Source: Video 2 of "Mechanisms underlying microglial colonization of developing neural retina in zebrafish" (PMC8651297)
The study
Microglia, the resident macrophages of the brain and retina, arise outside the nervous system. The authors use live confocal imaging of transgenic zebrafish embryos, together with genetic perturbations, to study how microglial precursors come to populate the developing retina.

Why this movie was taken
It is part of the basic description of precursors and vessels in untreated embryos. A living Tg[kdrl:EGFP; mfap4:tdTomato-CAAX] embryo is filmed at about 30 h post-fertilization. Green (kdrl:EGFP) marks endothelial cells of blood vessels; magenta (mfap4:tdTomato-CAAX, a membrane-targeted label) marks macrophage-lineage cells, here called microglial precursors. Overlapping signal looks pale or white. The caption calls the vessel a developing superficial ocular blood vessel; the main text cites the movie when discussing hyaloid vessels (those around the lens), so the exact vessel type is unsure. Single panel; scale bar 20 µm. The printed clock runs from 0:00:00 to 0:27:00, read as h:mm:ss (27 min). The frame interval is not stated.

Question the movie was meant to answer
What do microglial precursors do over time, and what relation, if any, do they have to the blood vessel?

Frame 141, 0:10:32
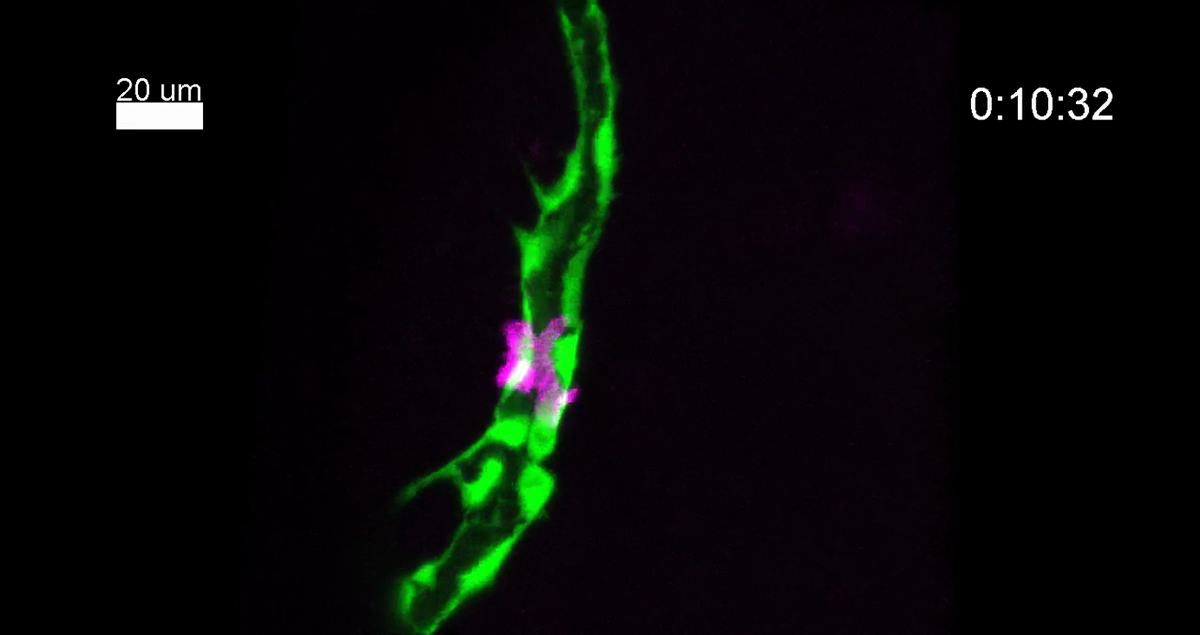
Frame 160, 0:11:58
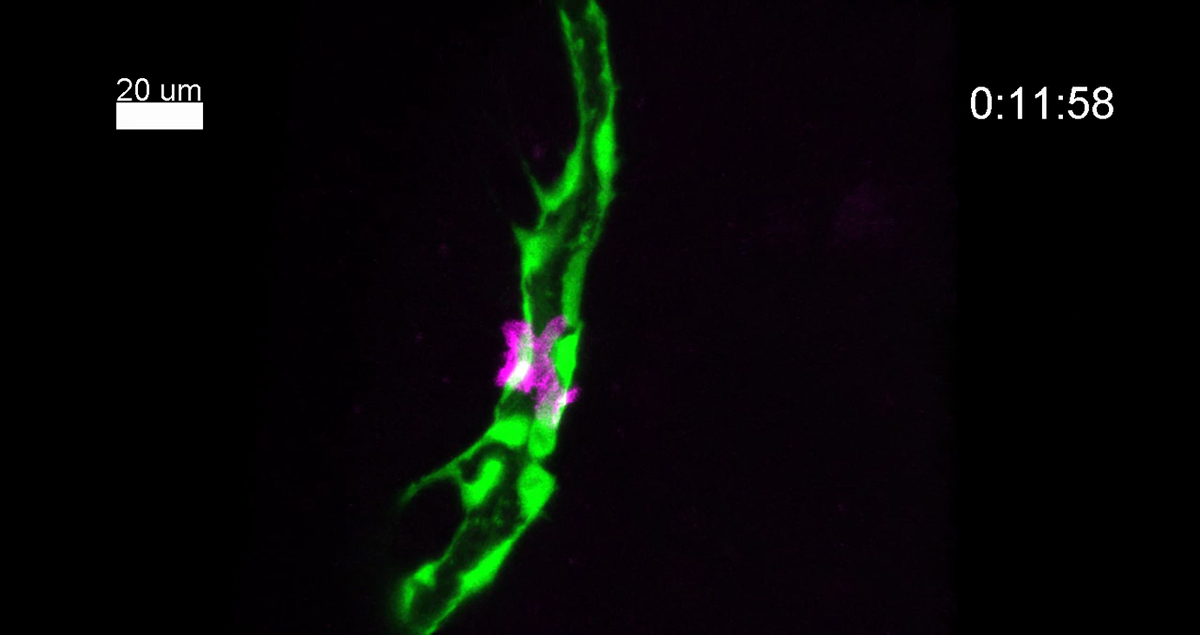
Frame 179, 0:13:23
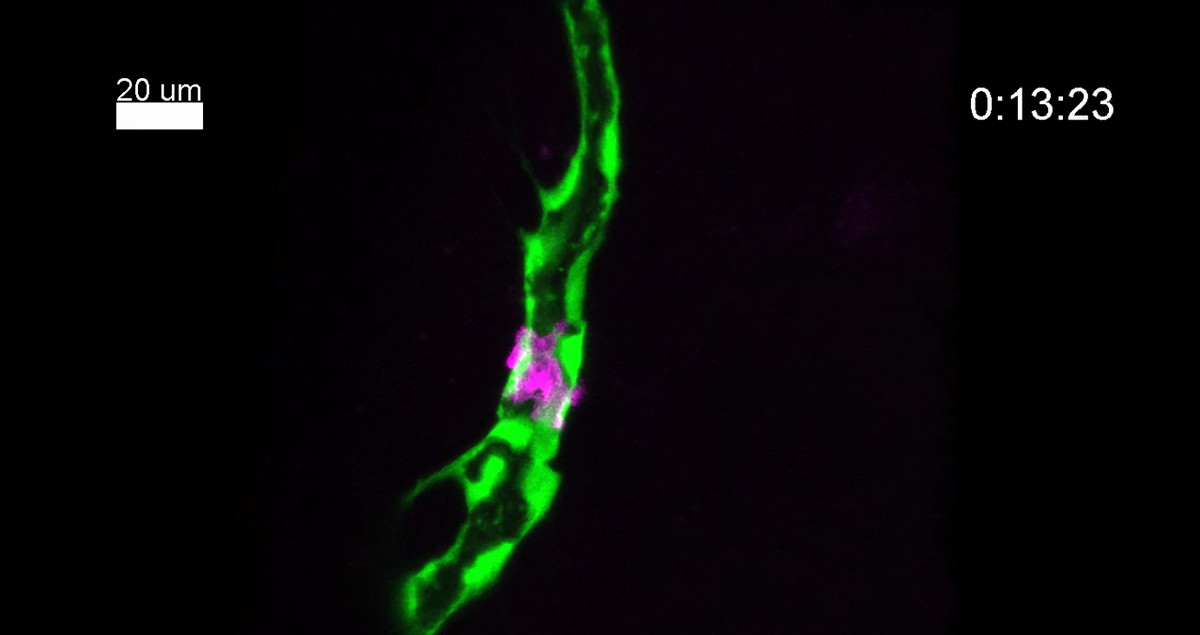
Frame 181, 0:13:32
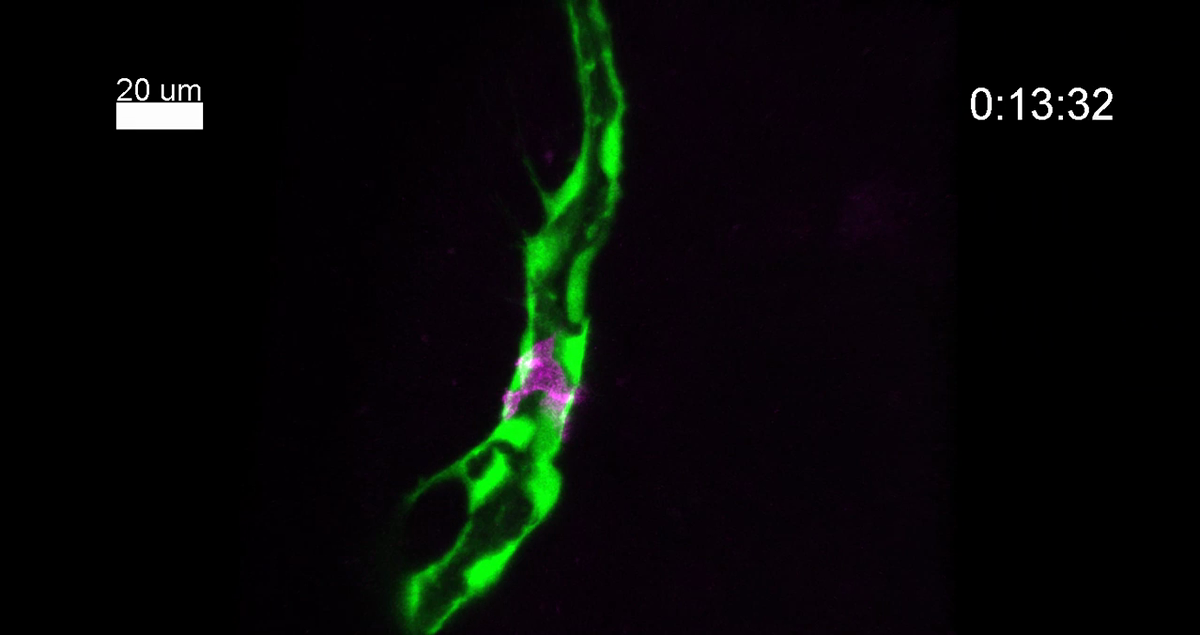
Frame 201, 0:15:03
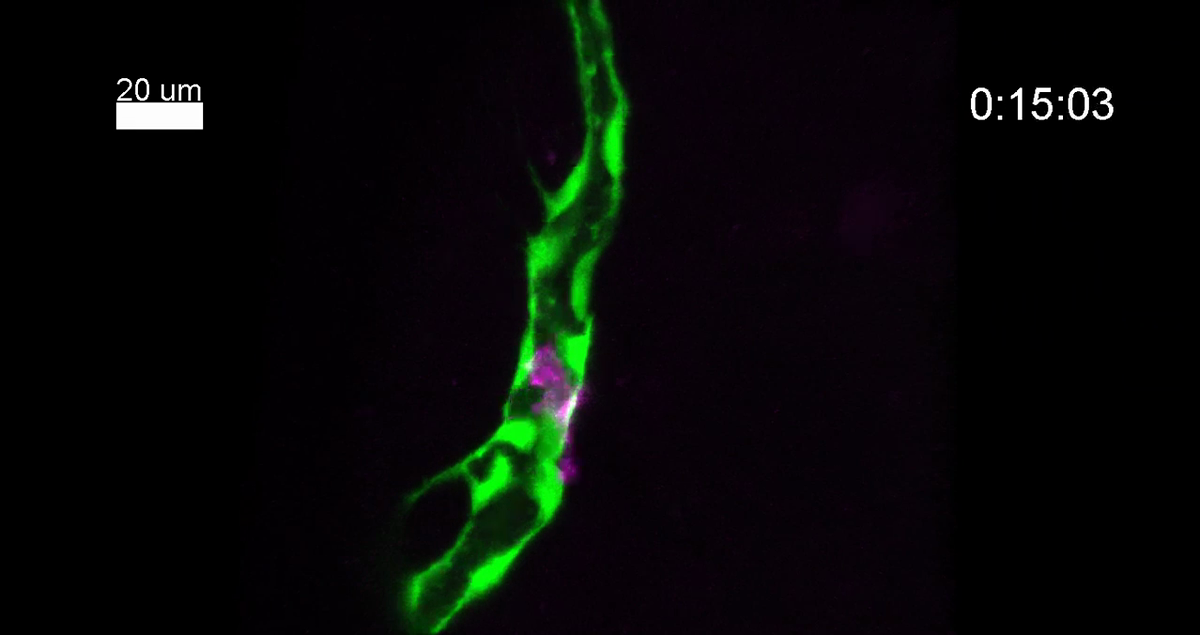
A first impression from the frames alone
The travel step could be a move from the lumen or a deeper face of the vessel to the outer side, not simple surface crawling. Seen: at 0:13:32 most labelled membrane lies over the core, between the walls. It then dims and shrinks to a faint tail (0:16:33 to 0:20:59), while a compact, very bright mass builds outside the near wall (0:18:03 onward). Visible mfap4 signal looks lowest around 0:15 to 0:16:33 and recovers outside. The notes explain this as bulk flowing forward along the outer surface. Inference: the same images would result if the cell squeezed from lumen to outside beside the recently divided endothelial cell, or wrapped from the deeper face of the vessel to its side, with tissue above dimming the signal. Membrane beyond the far wall at 0:04:31 and 0:10:32 argues against a wholly luminal cell, so a cell around or partly through the wall is more plausible.

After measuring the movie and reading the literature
Immune cell straddles vessel; wall crossing not shown
One young macrophage that already lay partly beside an eye vessel spread over it, dimmed and gathered again on the same side, which fits crawling over the outside of the vessel better than squeezing out through its wall, although the flat projection cannot settle depth.

The deciding test is missing: a cut across the vessel, or a label for its lumen. What follows rests on one cell in one flat projection.

The first reader saw a macrophage precursor lying between the walls of an eye vessel, fading, and reappearing as a bright mass beside it. Those images are real. Summed label fell by about half between about 0:05 and 0:17.5 and recovered to about three quarters of its peak. A static red patch and the vessel signal stayed steady, so bleaching or lost gain is unlikely. The window holds only about nine real time points.

A move from the lumen to the outside does not follow. At 4 of 4 points in the first five minutes, 41 to 49% of the label lay beyond the near wall. The cell then withdrew over the vessel, reached 4 to 10% beyond the far wall at about 0:10 to 0:11.5, and returned to the near side. At least 5% lay outside the vessel outline at 16 of 19 points. This is an out, over and back path rather than one exit. The return began with a thin strand along the near wall's outer edge, whose tip filled as the tail shrank.

Several measurements do not favour this reading. At about 0:13 to 0:14.5 almost all label lies over the vessel, so a passage then cannot be excluded. Label beyond both walls at once is faint (4 of 19 points, at least 0.5% each side). At about 0:19 to 0:21 the outside part was brighter than the rest, as an exit would give. At the deepest dimming the outside part was also dim at 2 of 2 testable points, but on few pixels. No gap appeared in the green wall where the cell crossed it, although that wall was dimmer than elsewhere early on, and a small pore would be missed.

In Video 3, one measured cell group straddling an eye-surface vessel was dimmer over the core (154 and 136) than beside it (230 and 218). So this look recurs, but it tells nothing about which side of the wall the cell is on.

The authors say the cell moves on the vessel surface. No figure opened shows the dim phase or a cross-section. Crawling round the outside of a zebrafish vessel is known for melanoma cells (PMC6041265).

I put outer-surface crawling, on whichever face, at about 80%, and some passage through the wall at about 12%. Why the label dimmed, and whether the divided endothelial cell matters, is untested. The original stacks, resliced across the vessel from 0:09 to 0:22, would decide the route.

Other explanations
1. Whole cell in the lumen, then exit: about 2%. Against: 41 to 49% of label outside at 4 of 4 early points. For: almost all label over the vessel at frames 175 and 195.
2. Cell partly through the wall: about 10%. For: a narrow waist over the near wall; outside part brighter than the rest at frames 257 and 277; in the early crossing rows the green wall was dimmer than in cell-free rows (medians 201, 197, 196, 179 against 242, 242, 250, 252 at frames 50 to 112). Against: no gap there; the lowest crossing-row value (132 to 147) was never below the lowest cell-free row (72 to 93), and at frames 195 to 277 crossing rows were brighter (243 to 254 against 197 to 206). A pore below about 1 um, or hidden in projection, would be missed.
3. Move from a deeper face to the side, still outside: a version of the best explanation, about 35% of it. For: lower red sharpness and the Video 3 dimming over the core. Against: sharpness does not recover with signal.
4. Part of the cell leaves the imaged depth: possible contributor to the dimming; stack limits are not given.
5. Bleaching, gain or scaling as main cause: about 3%. Against: steady patch and green, partial recovery, bright second cell late (90th percentile 215).
The remaining 5% or so is for explanations not considered.

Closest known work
Nearest opened: PMC8651297 (source): same movie, says the cell moves on the vessel surface. What is left as new is only an unreported, temporary dimming of one cell, whose cause is untested.
PMC6041265 (opened): melanoma cells in zebrafish wrap and extend along the outer surface of the caudal vein, seen in 3D; same geometry, other cell type, vessel and age.
PMC4406013 (opened): growth and lumen formation of superficial eye vessels, about 28 to 40 hpf; same vessel system, no macrophages in the passages read.
PMC6451432 (opened): Il34 and yolk-sac macrophage seeding of the brain; passages read do not address wall crossing.
PMC5423774 (search result only): perivascular cells on zebrafish brain vessels.
PMC5758709 (search result only): mouse yolk-sac pre-macrophages travel in the bloodstream, so a luminal origin is possible in another species.

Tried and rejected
My earlier claim that dim outside membrane persisted at frames 195 to 235 rested partly on edge pixels; with interior pixels only, frames 175 and 195 are untestable and 215 and 235 support it with few pixels. 'Both walls at once' is weakened to 4 of 19 points at a 0.5% threshold. Green-gap test along the near wall: no gap, but green is often bright or saturated and the test is blind to small pores. Red sharpness as a depth cue: inconclusive. Bleaching or gain loss: rejected. Video 3 summed-signal tracks: 189 ten-frame windows, 10% fell to half or less; not used, since stacks last about 6 file frames and tracks can merge. A check ran out of memory; early scale-bar reads failed and the areas in a check are wrong and unused. Searches returned no report of macrophage exit from eye-surface vessels at this age.

